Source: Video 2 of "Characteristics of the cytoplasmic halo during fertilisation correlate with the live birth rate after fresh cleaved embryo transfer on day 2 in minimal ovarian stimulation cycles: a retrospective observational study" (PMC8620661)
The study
The authors review time-lapse records of 902 human embryos from a fertility clinic, made by conventional IVF or sperm injection (ICSI) in natural or minimal-stimulation cycles and transferred on day 2. They annotate cytoplasmic events during fertilisation and compare them with patient, cycle and embryo data and with clinical outcome.

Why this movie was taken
It is one of two example videos illustrating the cytoplasmic wave (a wave seen travelling through the cytoplasm), the pronuclei and the cytoplasmic halo (a translucent peripheral zone with few granules). One human egg/embryo is filmed unstained in transmitted light, in greyscale, in a single panel (label "Well 1"), in an EmbryoScope+ incubator at 37 °C. Images were taken every 10 min in 11 focal planes; which plane is shown is not stated. The printed clock runs from 0.2 to 48.2 h; its zero point and the insemination method are not stated for this embryo. The female pronucleus was identified as the one near the second polar body. No scale bar.

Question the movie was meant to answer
Where and when do the wave, the pronuclei and the halo appear in this egg, and how are their positions related?

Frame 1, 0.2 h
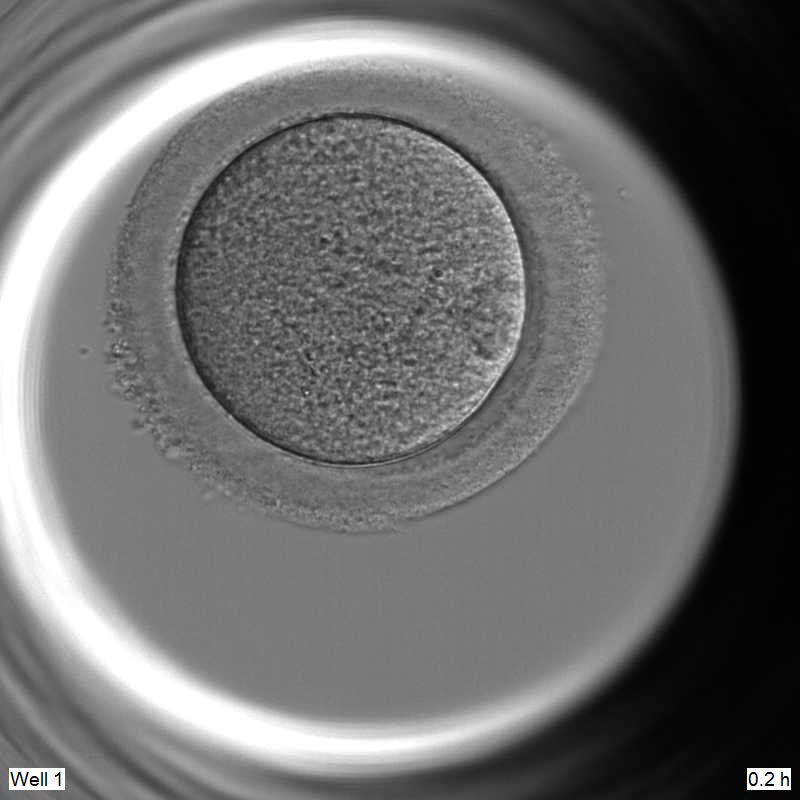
The system is a single human egg around the time of fertilisation, enclosed by the zona pellucida, the thick glycoprotein coat it shares with no other cell except cumulus remnants, which probably make the small clumps on one outer flank. Unstained, the cytoplasm gets its texture from mitochondria, endoplasmic reticulum and vesicles.

From other work, an egg waits at metaphase II until sperm PLCζ sets off calcium oscillations. It then completes meiosis, expels a second polar body and builds nuclear envelopes around both sets of chromosomes. The sperm centrosome organises a microtubule aster; dynein-driven transport along it brings the pronuclei together and draws organelles inward, which can leave a clear cortical halo. The movie asks where a cytoplasmic wave fits into this sequence, and whether its position relates to the pronuclei and halo.

At 0.2 h none of these has appeared. Granules fill the egg almost evenly to its membrane, so organelles have not withdrawn from the cortex, and no pronucleus interrupts them. The egg nearly fills its coat, leaving little perivitelline space. One edge is slightly flattened beside a smoother patch, possibly near the spindle or an out-of-focus polar body. No polar body is clear in this plane, so meiotic stage and sperm entry cannot be judged.

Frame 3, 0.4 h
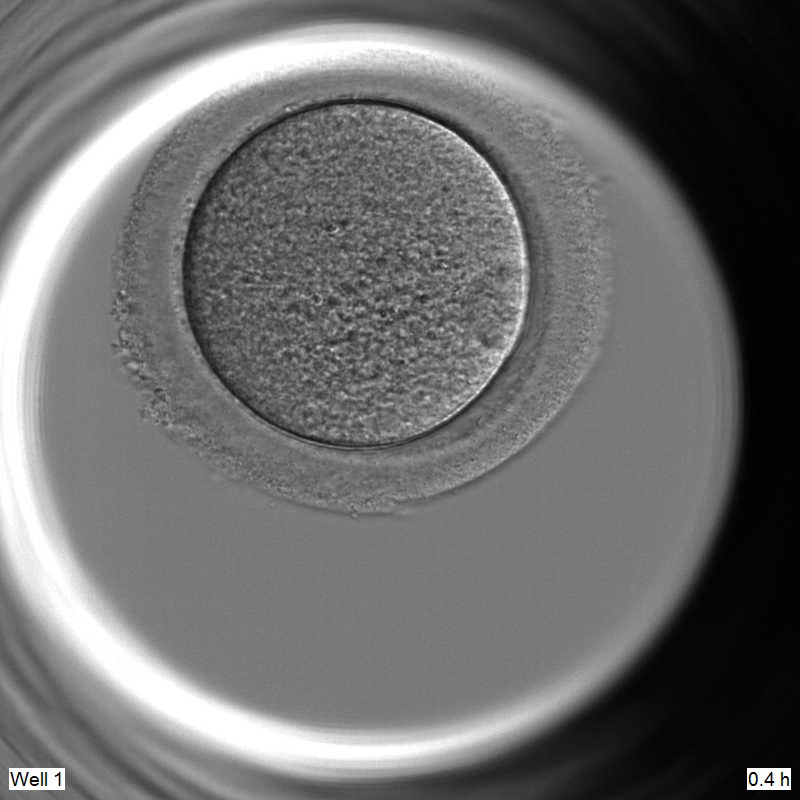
The egg still shows no cytoplasmic wave, pronucleus or halo. Over about 10-20 minutes its organelles have rearranged only locally: the granules remain packed up to the membrane, and no front or directed stream crosses the cytoplasm. They look coarser in the middle and on one side of it, but the egg and its coat have shifted together in the well, so a slightly different optical section could explain this as well as real clustering of vesicles and endoplasmic reticulum.

The smoother patch with a small dark spot stays beside the slightly flattened edge, which makes it more likely a real structure than a chance gap among moving granules. In human eggs the meiotic spindle lies just under the cortex and excludes larger organelles, so the smooth cytoplasm could be the spindle region. The dark spot could equally be the first polar body lying out of focus above or below that edge, since a mature egg should have one and none shows in the perivitelline space here. No second polar body is being pushed out in this plane, so completion of meiosis is not yet visible.

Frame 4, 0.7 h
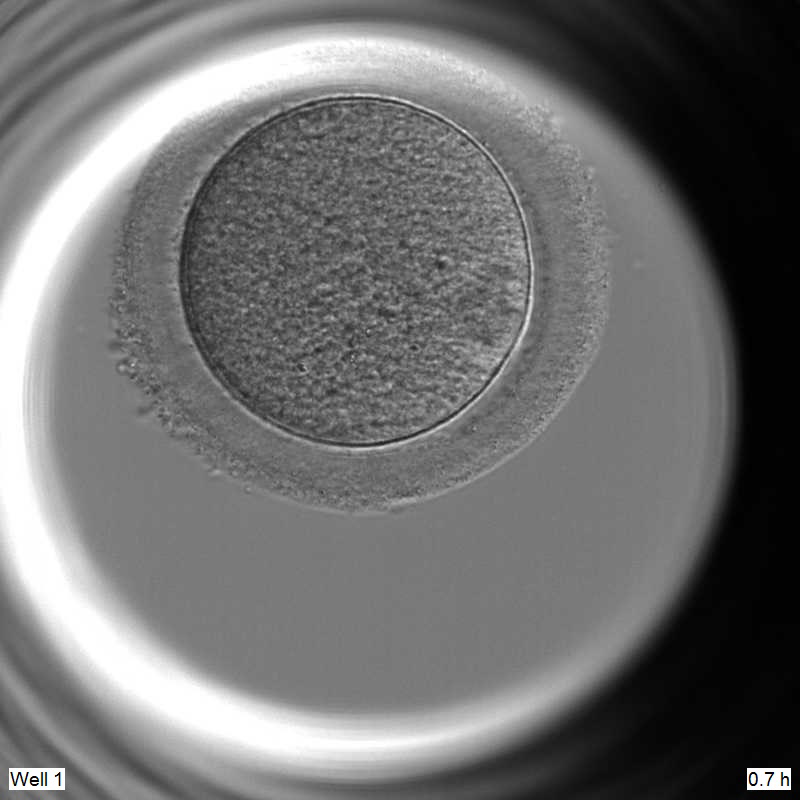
The egg has still not started any of the visible fertilisation events: no wavefront crosses the cytoplasm, no pronucleus interrupts it, and its granules still reach the membrane with no halo. Its organelles are not quite evenly mixed, however. The half that looked coarser at 0.4 h is still the coarser one, although the contrast between the halves is weaker, so part of that pattern is probably real vesicle and endoplasmic reticulum clustering. No sperm aster can be seen drawing organelles inward, though a small early one would be invisible without staining.

The few dark, refractile inclusions, probably vesicles or lipid-rich bodies, now lie in different places. Slow cytoplasmic mixing could do this over about 20 minutes, but the egg's edge has sharpened into a thin double line and the remnants on the coat look different too, so a change of focus or slight rotation is at least as likely.

The smoother patch beside the flattened edge is softer but still recognisable, so it has survived the change of optical section. That fits a lasting structure there, either cortical cytoplasm around the spindle or an out-of-focus first polar body. No second polar body is visible in this plane.

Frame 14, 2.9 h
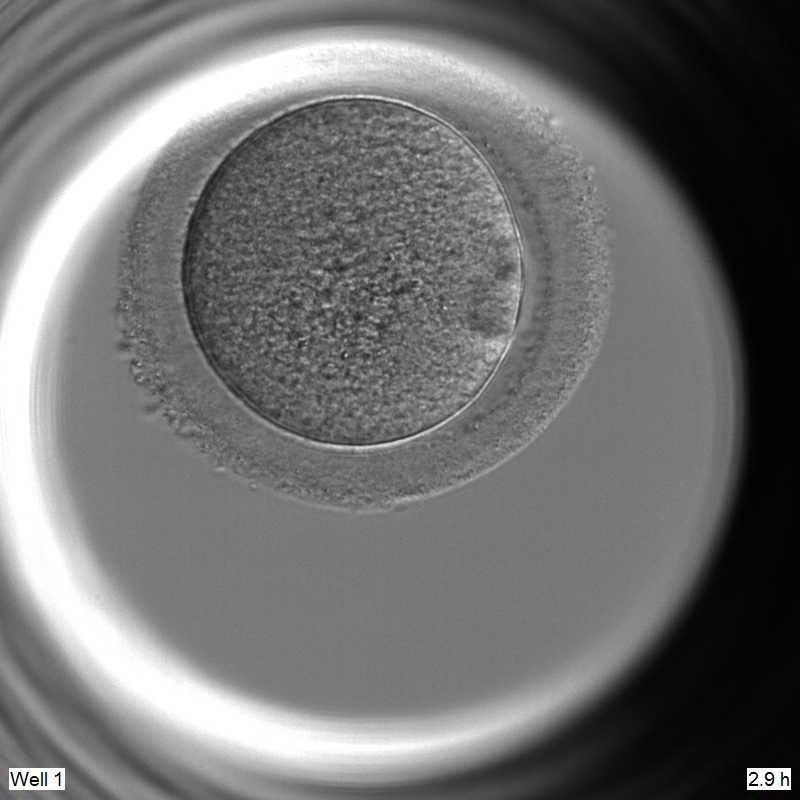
The egg is reorganising its cortex on one side, probably as it completes meiosis and prepares to expel the second polar body, and its cytoplasmic wave is probably beginning. The smoother patch persists at that edge throughout. The cortical change comes late: after about 2.4 h the membrane there flattens and draws back from the zona, widening the perivitelline space, while clear cytoplasm brackets two darker areas beneath it. One of these is the long-standing dark patch; the other is newer and lies under the flattening membrane, so it is the better candidate for the spindle region.

In other work, the anaphase II spindle triggers local actomyosin contraction as a polar body forms, which would fit so local a change. No separate polar body is visible yet, and one forming out of focus or a sperm-entry cone could look similar.

Coarse granules, already denser in one half of the egg, gather into a broad band that drifts from that half toward the centre, mostly after about 2 h, while the cytoplasm it leaves near the cortex turns finer. The egg and its coat now hold still, so a focus change is a poor explanation for this steady shift; aster growth or cortical flow could drive it. No pronucleus or general halo is evident.

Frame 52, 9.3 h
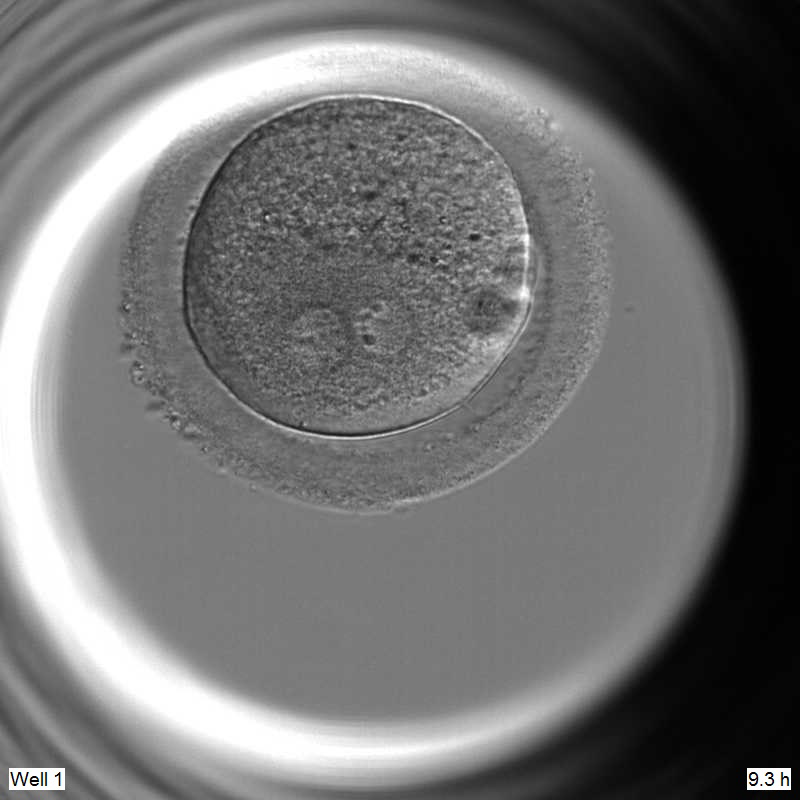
The egg completes meiosis, a wave crosses its cytoplasm, and two pronuclei form. A small body bulges outside the flattened membrane from about 3.1 h and is obvious by 3.5 h, almost certainly the second polar body. It emerges beside the older dark patch, not from it, and the patch stays unchanged, so that patch is more likely the first polar body lying out of focus against the egg than the spindle.

The band of coarse granules that began in one half lies centrally at 4.0 h and reaches the other half by about 5.3 h, a shift of roughly 0.7 of the egg's radius since 2 h, fastest after 4 h. It leaves finer cytoplasm behind it, then spreads partly back toward the centre. A growing sperm aster sorting organelles could drive it, though no microtubules are visible.

A faint pronucleus appears in the finer zone around 6.2 h, two by about 7.1 h, so they form in the half where the wave started. Both enlarge and lie side by side by 9.3 h, with spots that are probably nucleolar precursors; the one nearer the polar body is presumably female. A clear rim opens along the cortex on this side as the wave leaves, by about 5 h, before any pronucleus is visible, and persists to 9.3 h. This early halo suggests inward organelle transport.

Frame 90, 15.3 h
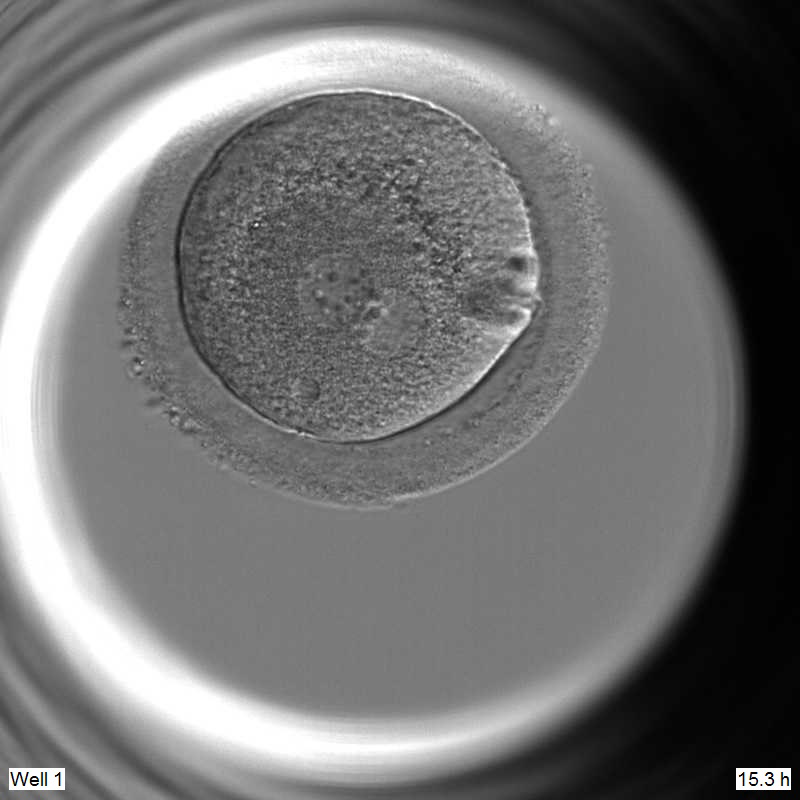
The zygote keeps two intact pronuclei, matures them and moves them toward its centre. They enlarge and press together by about 12 h, then shift inward as a pair, tilting, and have not broken down by 15.3 h. Their nucleolar precursors differ: a few large ones line the side facing the partner in the presumed female pronucleus, nearer the polar body, while many small ones stay scattered in the other. In other work, chromatin and these bodies gather at the interface through microtubules and dynein, so the second pronucleus seems to lag.

Coarse granules, loosely spread at first, condense by 14.3 h into an arc around the fine-textured pronuclear zone, leaving finer, paler cytoplasm outside it. The halo is therefore extending opposite the pronuclei, whereas the early clear rim on their side becomes less distinct as fine granules approach the membrane; focus may contribute. Continued aster-based organelle transport probably explains the arc.

A small round body near the cortex, clear by 15.3 h, may be a vacuole; a micronucleus cannot be excluded.

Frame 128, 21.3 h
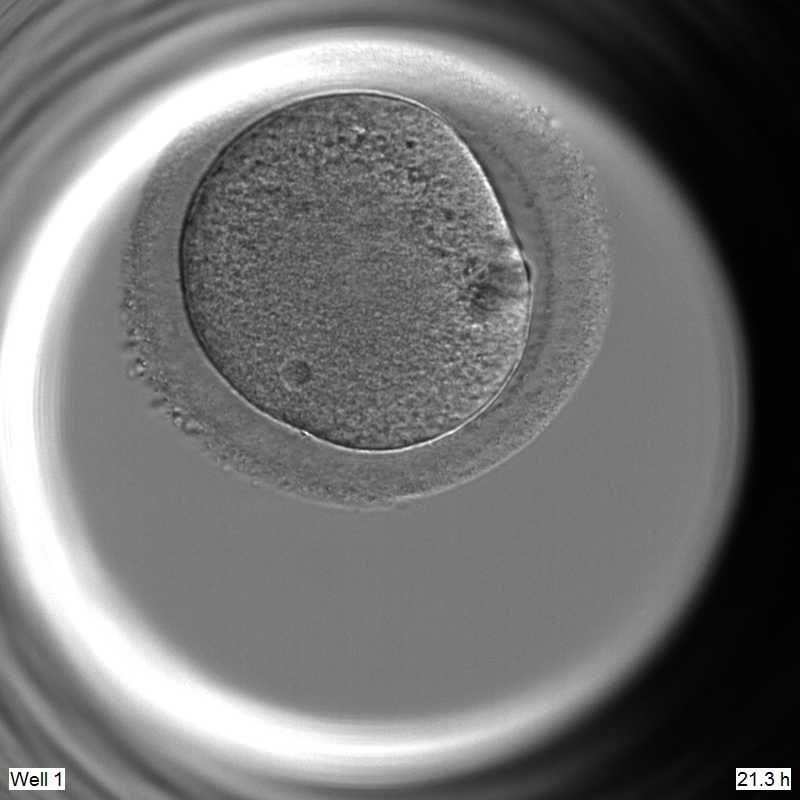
The zygote leaves interphase: its pronuclei break down and it enters the first mitosis. Both remain paired inside the granule arc until 19.1 h, with some nucleolar precursors of the lagging pronucleus gathered at the interface. At 19.2 h only a faint fine-textured patch marks the site, and by 19.4 h it too has gone, so the visible breakdown takes about 20 minutes and affects both together. In other work, CDK1-driven lamina disassembly and nucleolar precursor dissolution accompany spindle assembly; no spindle can be seen here.

The coarse granules spread toward the cortex after breakdown, so the halo narrows. Remodelling of the interphase aster probably releases organelles from inward transport.

The small cortical body swells until just before breakdown, is distorted at 19.1-19.2 h, is round again at 19.4 h and then shrinks, losing about a third of its diameter by 21.3 h. Its persistence favours a vacuole, but the match with pronuclear timing keeps a micronucleus possible; the sudden distortion also fits a brief change of cytoplasmic tension at mitotic entry.

By 21.3 h the membrane beside the polar body flattens away from the zona, probably through mitotic cortical contractility, but no cleavage furrow is visible.

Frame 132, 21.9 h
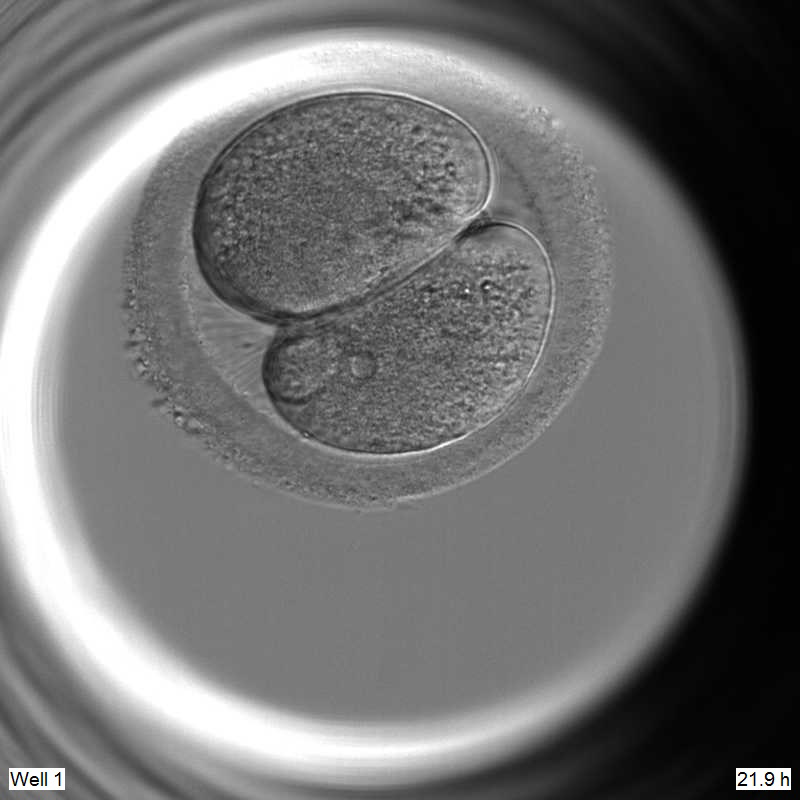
The zygote completes its first cytokinesis in about 30 minutes, dividing into two blastomeres of similar size. The flattening at 21.3 h was therefore the prelude to furrowing. By 21.5 h a sharp furrow cuts in there, while the opposite cortex only ruffles. By 21.6 h both sides are indented, with a bleb at the later one, and by 21.8 h membranes separate the cells. The dark patch beside the polar body slides into the first cleft at 21.6 h and no longer lies over cytoplasm by 21.8 h, which supports polar-body material resting on the egg; in monkey zygotes the polar bodies are likewise swept into the furrow [PMC6814755].

A granule-poor band marks the division plane before the membranes meet, probably where the anaphase midzone and asters exclude organelles. In other work, signals from this region activate RhoA and an actomyosin ring; the lopsided start could reflect an off-centre spindle. Fine strands span the widened gap between the late-furrowing cortex and the zona, probably membrane tethers left as the cortex retracted.

One blastomere inherits the small round body. Its intact outline through mitosis further favours a vacuole over a micronucleus. A larger rounded lobe beside it may be a resorbing bleb or membrane fold. No daughter nuclei are visible yet.

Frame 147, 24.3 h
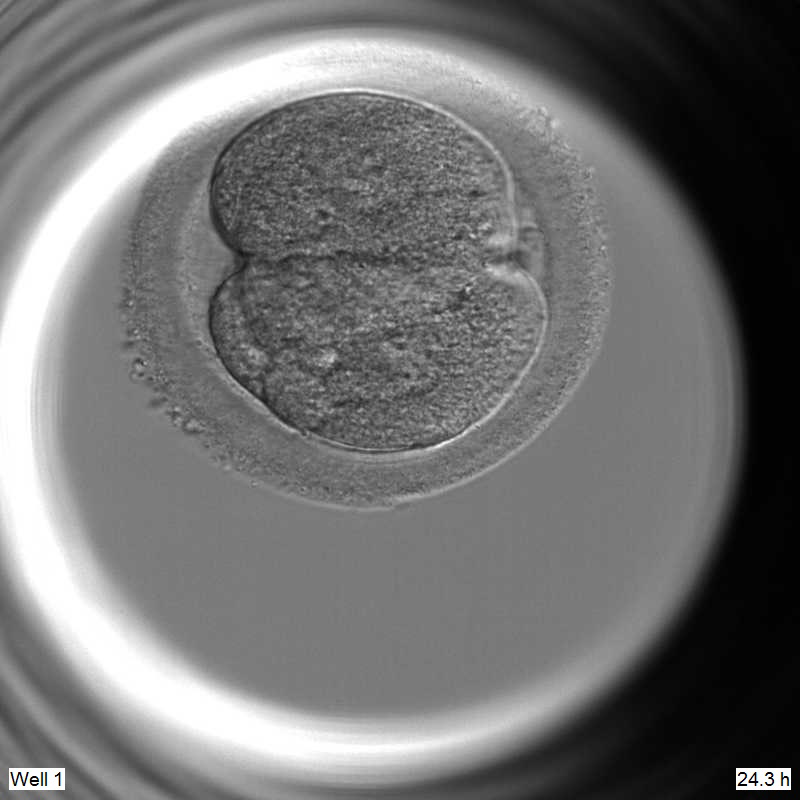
The two blastomeres stay separate and settle after division, as cortical contractility probably falls on exit from mitosis. Their shared boundary swings from oblique to nearly straight across the embryo, mostly by 23.5 h, and they spread into the gap on the late-furrowing side, where the tethers fade. Their interface also blurs, perhaps because it now tilts through the focal plane; fusion is unlikely since both clefts remain.

The blastomere that inherited the round body remodels its surface beside that cleft. Its lobe enlarges and folds from 22.4 to 23.0 h, then flattens into a rim by 24.3 h, supporting a bleb or membrane fold being smoothed or resorbed. The round body can no longer be followed reliably among these folds, so its identity stays open.

In its sister, coarse granules briefly border a finer zone at 22.7 h, then mix more evenly, and the clear cap near the polar-body-side cleft shrinks, suggesting that post-mitotic asters remodel. A faint central patch could be a nucleus forming, but no nuclear outline is clear.

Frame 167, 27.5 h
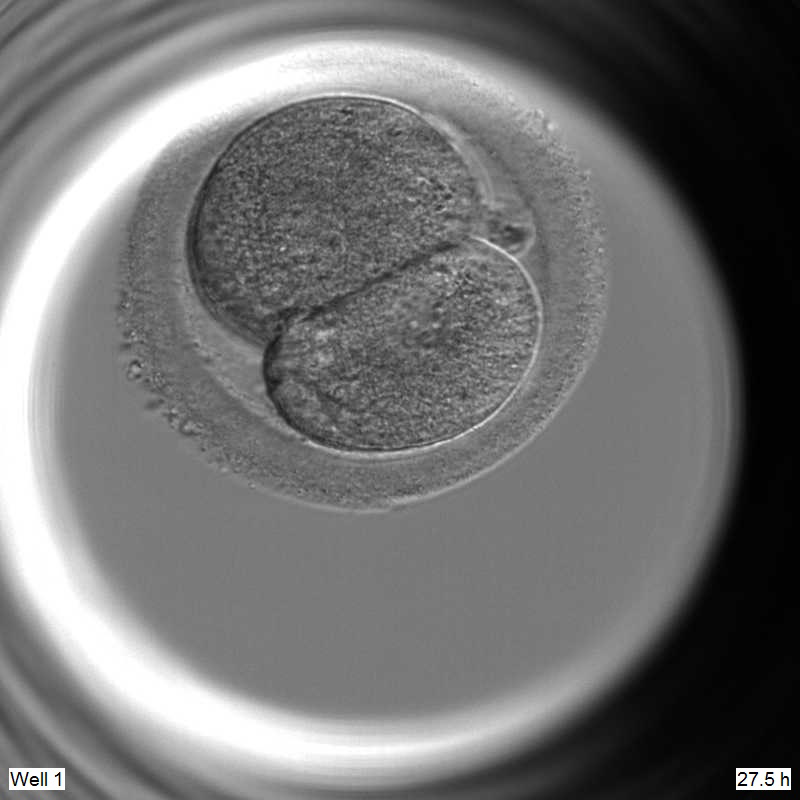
The two-cell embryo is in interphase, and the blastomere that inherited the round body has probably rebuilt a nucleus. From about 26.4 h a fine-textured patch with small spots appears near its interface, clearer by 27.5 h; the spots are probably nucleolar precursors. Coarse granules lie between it and the polar-body-side cortex, as expected if the nucleus displaces organelles. Its sister shows only a faint central patch, clearest around 24.8-25.9 h, so its nucleus is uncertain and may lie out of focus.

The contact swings obliquely again, mostly by 26.4 h, and sharpens into a straight line, so the blurred interface at 24.3 h was probably tilt, not fusion. Both cells round up and space reopens on the late-furrowing side, briefly spanned by fine strands. Cortical tension balanced against adhesion could explain this, though the pair may also be rotating within the zona, which would help bring the polar body beside the cleft into view.

Pale bodies and folds persist in the cortex where the lobe flattened, so resorption is incomplete.

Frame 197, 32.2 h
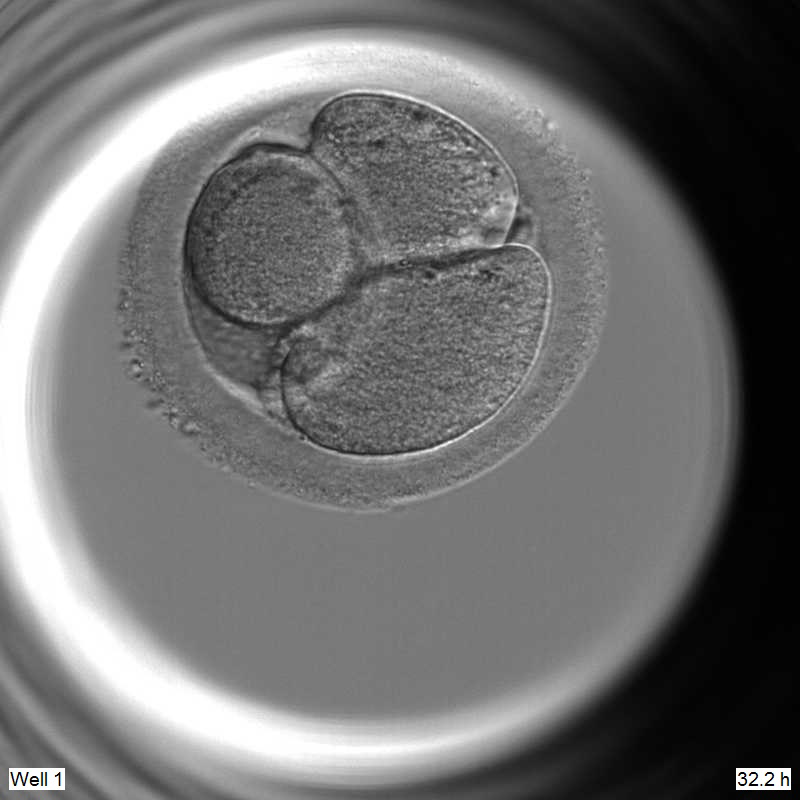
The embryo goes from two cells to at least three as the blastomere that did not inherit the round body divides first. Its sister remains undivided in this plane. The gap of about 10 h since the first cleavage suits one cell cycle.

Both cells probably enter mitosis together at about 30.5 h. The spotted nuclear patch beside the interface can be followed to about 30.3 h and is gone by 30.6 h. The dividing cell shows a similar faint spotted patch around 30.0-30.3 h, making its previously uncertain nucleus more likely, and it is lost at the same time. Granules then become finer and more even in both, as expected if nuclear breakdown releases the interphase organelle arrangement, though focus may contribute. The first divider therefore needs only about 1.6 h from breakdown to division while its sister is still waiting, so the asynchrony arises mostly within mitosis.

Cytokinesis is fast: no furrow shows at 31.9 h, daughters overlap at 32.1 h, and by 32.2 h a round daughter and an elongated one, next to the polar body, are separated. The neighbour's contact surface tilts to accommodate them.

Small bodies at the late-furrowing cleft, clear from 30.6 h, are probably blebs or fragments. A dim granular area appears beneath the round daughter as the furrow forms; it could be a fragment or an out-of-focus cell.

